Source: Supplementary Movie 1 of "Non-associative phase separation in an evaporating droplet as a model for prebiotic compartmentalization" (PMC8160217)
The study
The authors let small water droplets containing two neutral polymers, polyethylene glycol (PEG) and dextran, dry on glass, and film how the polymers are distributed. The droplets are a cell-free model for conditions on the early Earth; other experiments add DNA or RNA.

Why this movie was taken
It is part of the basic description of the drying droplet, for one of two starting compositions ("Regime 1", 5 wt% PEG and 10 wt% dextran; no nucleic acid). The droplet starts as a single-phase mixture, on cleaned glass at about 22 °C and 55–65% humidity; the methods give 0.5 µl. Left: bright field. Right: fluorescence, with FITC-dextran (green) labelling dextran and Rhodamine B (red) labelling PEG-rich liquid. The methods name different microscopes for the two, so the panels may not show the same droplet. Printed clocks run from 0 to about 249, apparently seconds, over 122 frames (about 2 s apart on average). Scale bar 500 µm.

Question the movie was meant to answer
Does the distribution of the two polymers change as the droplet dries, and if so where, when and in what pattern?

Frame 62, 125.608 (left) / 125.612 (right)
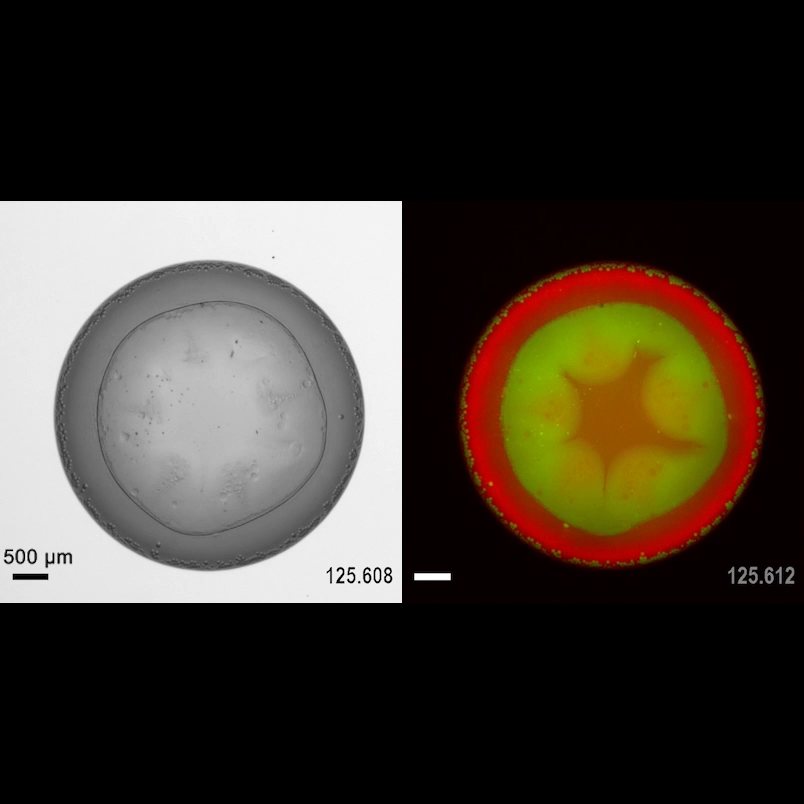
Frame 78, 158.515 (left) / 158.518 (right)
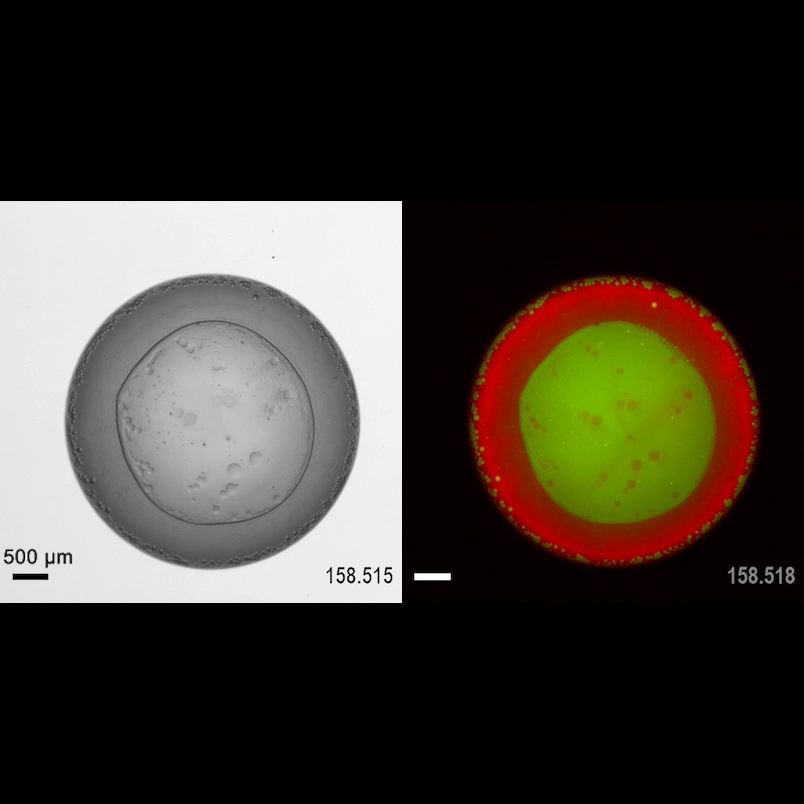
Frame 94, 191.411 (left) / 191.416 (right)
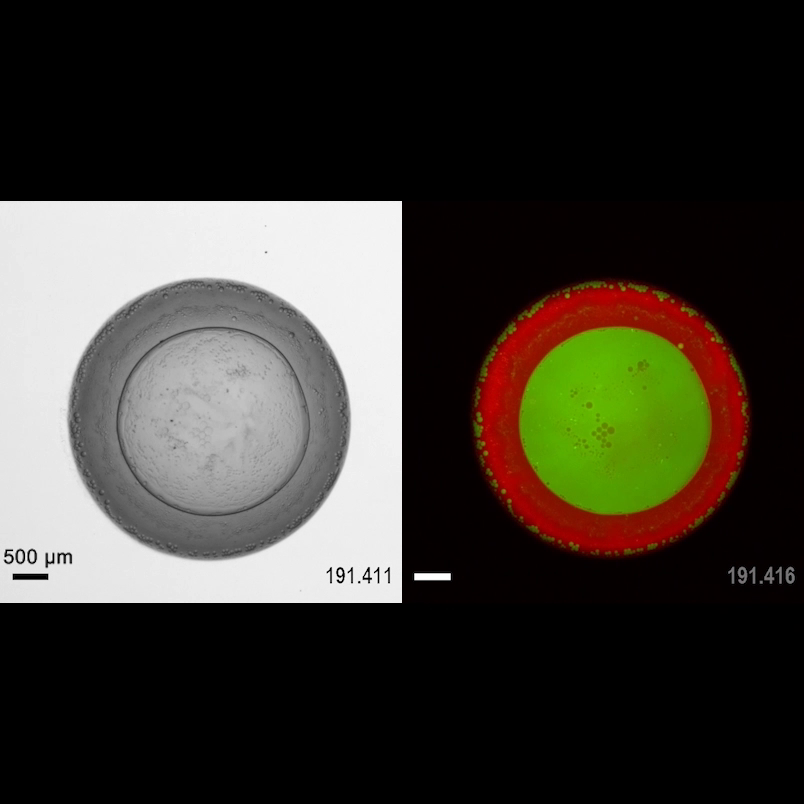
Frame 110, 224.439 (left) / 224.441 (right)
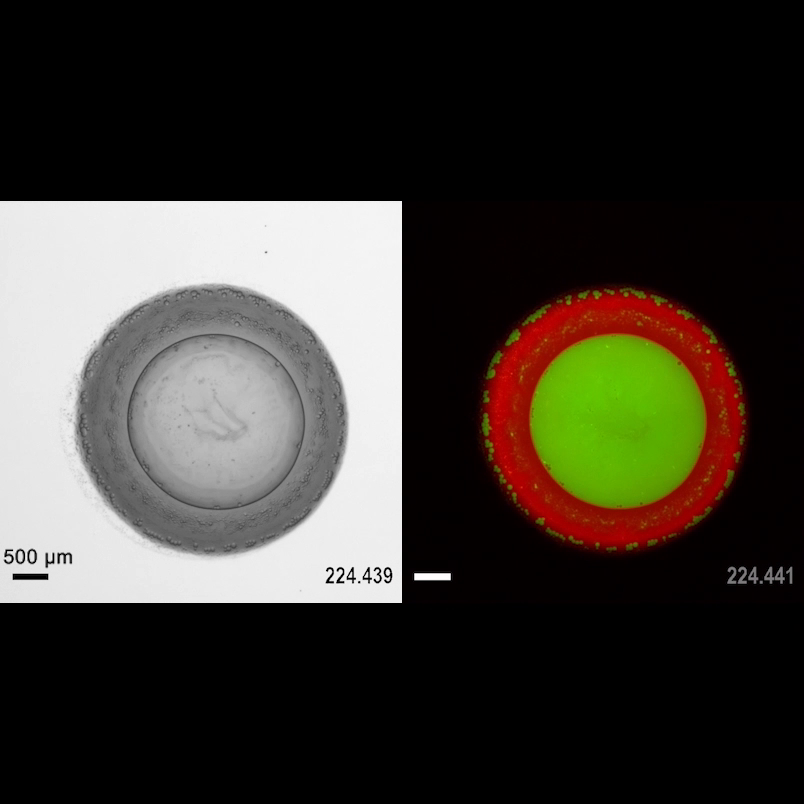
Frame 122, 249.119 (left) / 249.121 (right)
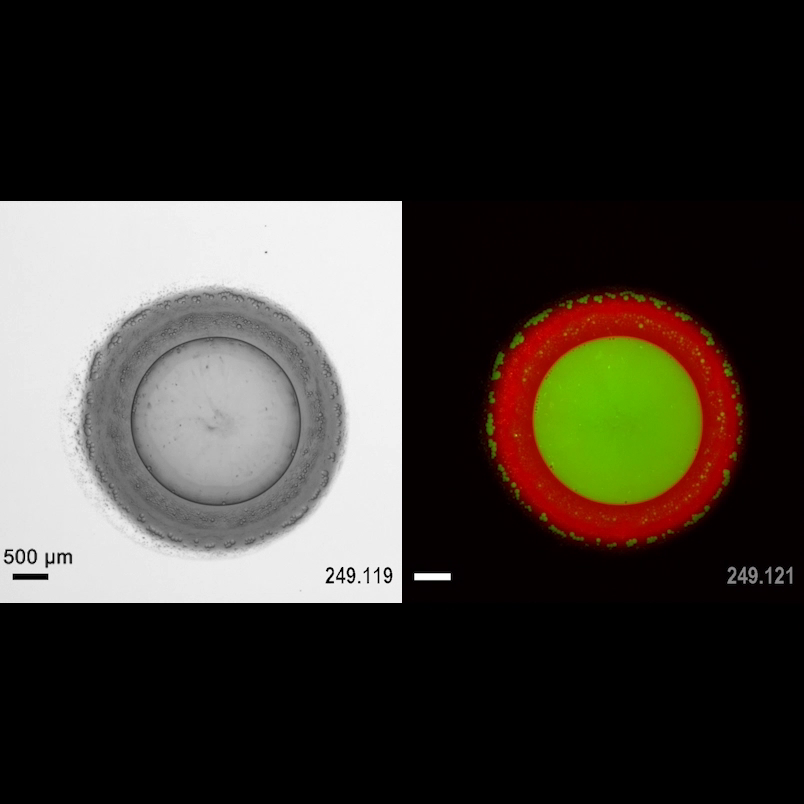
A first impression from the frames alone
The large PEG-rich droplet opens into a diffuse patch, followed by near-synchronous loss of most inclusions. A droplet of about 0.35 mm loses its sharp outline at about 181 s and becomes a diffuse Rhodamine B patch; most surrounding inclusions then vanish between 183 and 191 s. That is fast and collective for ripening. Inference: the large droplet may reach the air surface, open into a thin PEG-rich layer, and provide an interface that nearby droplets join. This resembles a one-off discharge of an internal compartment, which would matter for release of trapped solutes.

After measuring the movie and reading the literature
A trapped droplet opens, then its neighbours vanish
In one drying polymer droplet, the largest trapped PEG-rich droplet lost its outline within about two seconds and spread into a diffuse patch, and over roughly the next 18 seconds nearly all the smaller trapped droplets visible in fluorescence disappeared, those within about 0.6 mm of the patch mostly going first.

What cannot be tested comes first: this is one droplet seen from one direction, so the height of the patch, the cause of the later losses and any release of solute are open.

The event itself is real. As the droplet dries, a central dextran-rich pool traps PEG-rich droplets. They drift inward, several merge at frames 84-85, and the resulting drop, about 0.3 mm wide, has a crisp bright-field outline at 179 s and none at 181 s. Its dye is not lost then: it spreads into a patch whose half-maximum radius doubles from 257 to 543 µm by 189 s while the pool's integrated excess stays level or rises slightly. Focus did not slip. The spreading outpaces dye diffusion in water (calculated), so it is a flow.

The neighbours' loss is collective but not synchronous. The count stays near 83 for 4-6 s, then falls to 32 by 191 s and 5 by 198 s. Of 83 inclusions followed from 185 s, those traceable at 189 s or later were 0 of 16 within 450 µm of the patch centre, 4 of 21 at 450-600 µm and 29 of 46 beyond. No such order existed before the opening. But beyond 600 µm distance no longer matters, and other centres on the same side of the pool fit equally well. So the patch may trigger nearby losses, or merely mark where the film is thinnest. Size does not predict survival, and the largest went first, which argues against ripening, although some inclusions fade over a few frames and up to 18 of 38 tracked losses may be mergers or misses. One isolated inclusion turned into a faint halo before fading, but seven isolated losses averaged show no halo above random.

The likeliest cause is that the inclusion breaks through to a boundary and spreads along it. In the paper's own measurement on another droplet, the height at this time is about 80-90 µm, so a 0.3 mm inclusion must be a flat disc near both air and glass. Lower surface tension and density favour the air side; glass is not excluded.

The paper measures these inclusions and refers to the time just before they 'finally coalesce together', but Fig. 1 jumps from 102.6 to 203.9 s. SI Fig. 9 shows other regime-1 droplets keeping inclusions late, and none of the five other movies can test it. Bursting of phase-separated microdroplets at the surface of drying oil/alcohol droplets is already published (PMC10515642). This is a modest all-aqueous example of a known kind.

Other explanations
1. Spreading on the glass. For: the disc must be near the glass too (inference); the paper says PEG adsorbs to silica. Against: PEG phase is lighter, and spreading of tens of µm/s on glass through viscous dextran seems fast (inference). Untested; 25%.
2. Defocus or sinking. Against: edge sharpness held and the patch widened to about 1.1 mm. 3%.
3. Dissolution or ripening. Against: the largest goes first and size does not predict survival (rho -0.12, n=83). For: some tracked inclusions fade over 2-3 frames, and the patch itself fades after f93. 10% as main cause of the losses.
4. Pairwise coalescence. It builds the large drop and may account for up to 18 of 38 tracked losses; it cannot by itself empty the pool with no large drop left. Contributory.
5. Shared cause without triggering: the film is thinnest off-centre, so inclusions on that side open first. Fits that any centre on that side works equally well and that order is lost beyond 600 µm. 50% for the ordering.

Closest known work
Nearest: PMC10515642 (opened, passages): in drying ethanol/siloxane droplets, phase-separated microdroplets at the liquid-air interface coalesce to about 200 µm and 'violently burst', attributed to buoyancy. Same: evaporation-made inclusions merge, then burst; larger ones more vigorously. Differs: oil/water system. What is left as new here: one example in an all-aqueous PEG/dextran droplet, with retained dye spreading as a patch and nearby inclusions lost earlier.
PMC8160217 (source, opened): inclusions and their coarsening measured; opening and spreading not described in what I read.
PMC8954583 (opened, passages): evaporating dextran/PEG droplets; rings and strings set by wetting; no bursting inclusions in the passages.
PMC5827038 (abstract only): Marangoni spreading of a drop on an aqueous surface.
PMC10847435 (abstract only): multicompartment coacervates by evaporation; no such discharge in the abstract.

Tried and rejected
Rejected: focus change; repeated frames; defocus of the drop. Came out against my reading: outward push of neighbours (none); average halo around 7 isolated losses (not above random); order beyond 600 µm (none, n=46) and specificity of the patch as centre (other centres on that side equal); 18 of 38 losses may be mergers or misses. For it: no order before opening. Method faults: blob detections of 364 µm were spurious and removed by a contrast filter; links before frame 87 are unreliable because of fast motion. Movie 2 shows a weak orange patch near a merging pool at frames 85-91 but no inclusion population, so it was not counted. Cannot be run here: height of the patch, cause of the losses, solute release.

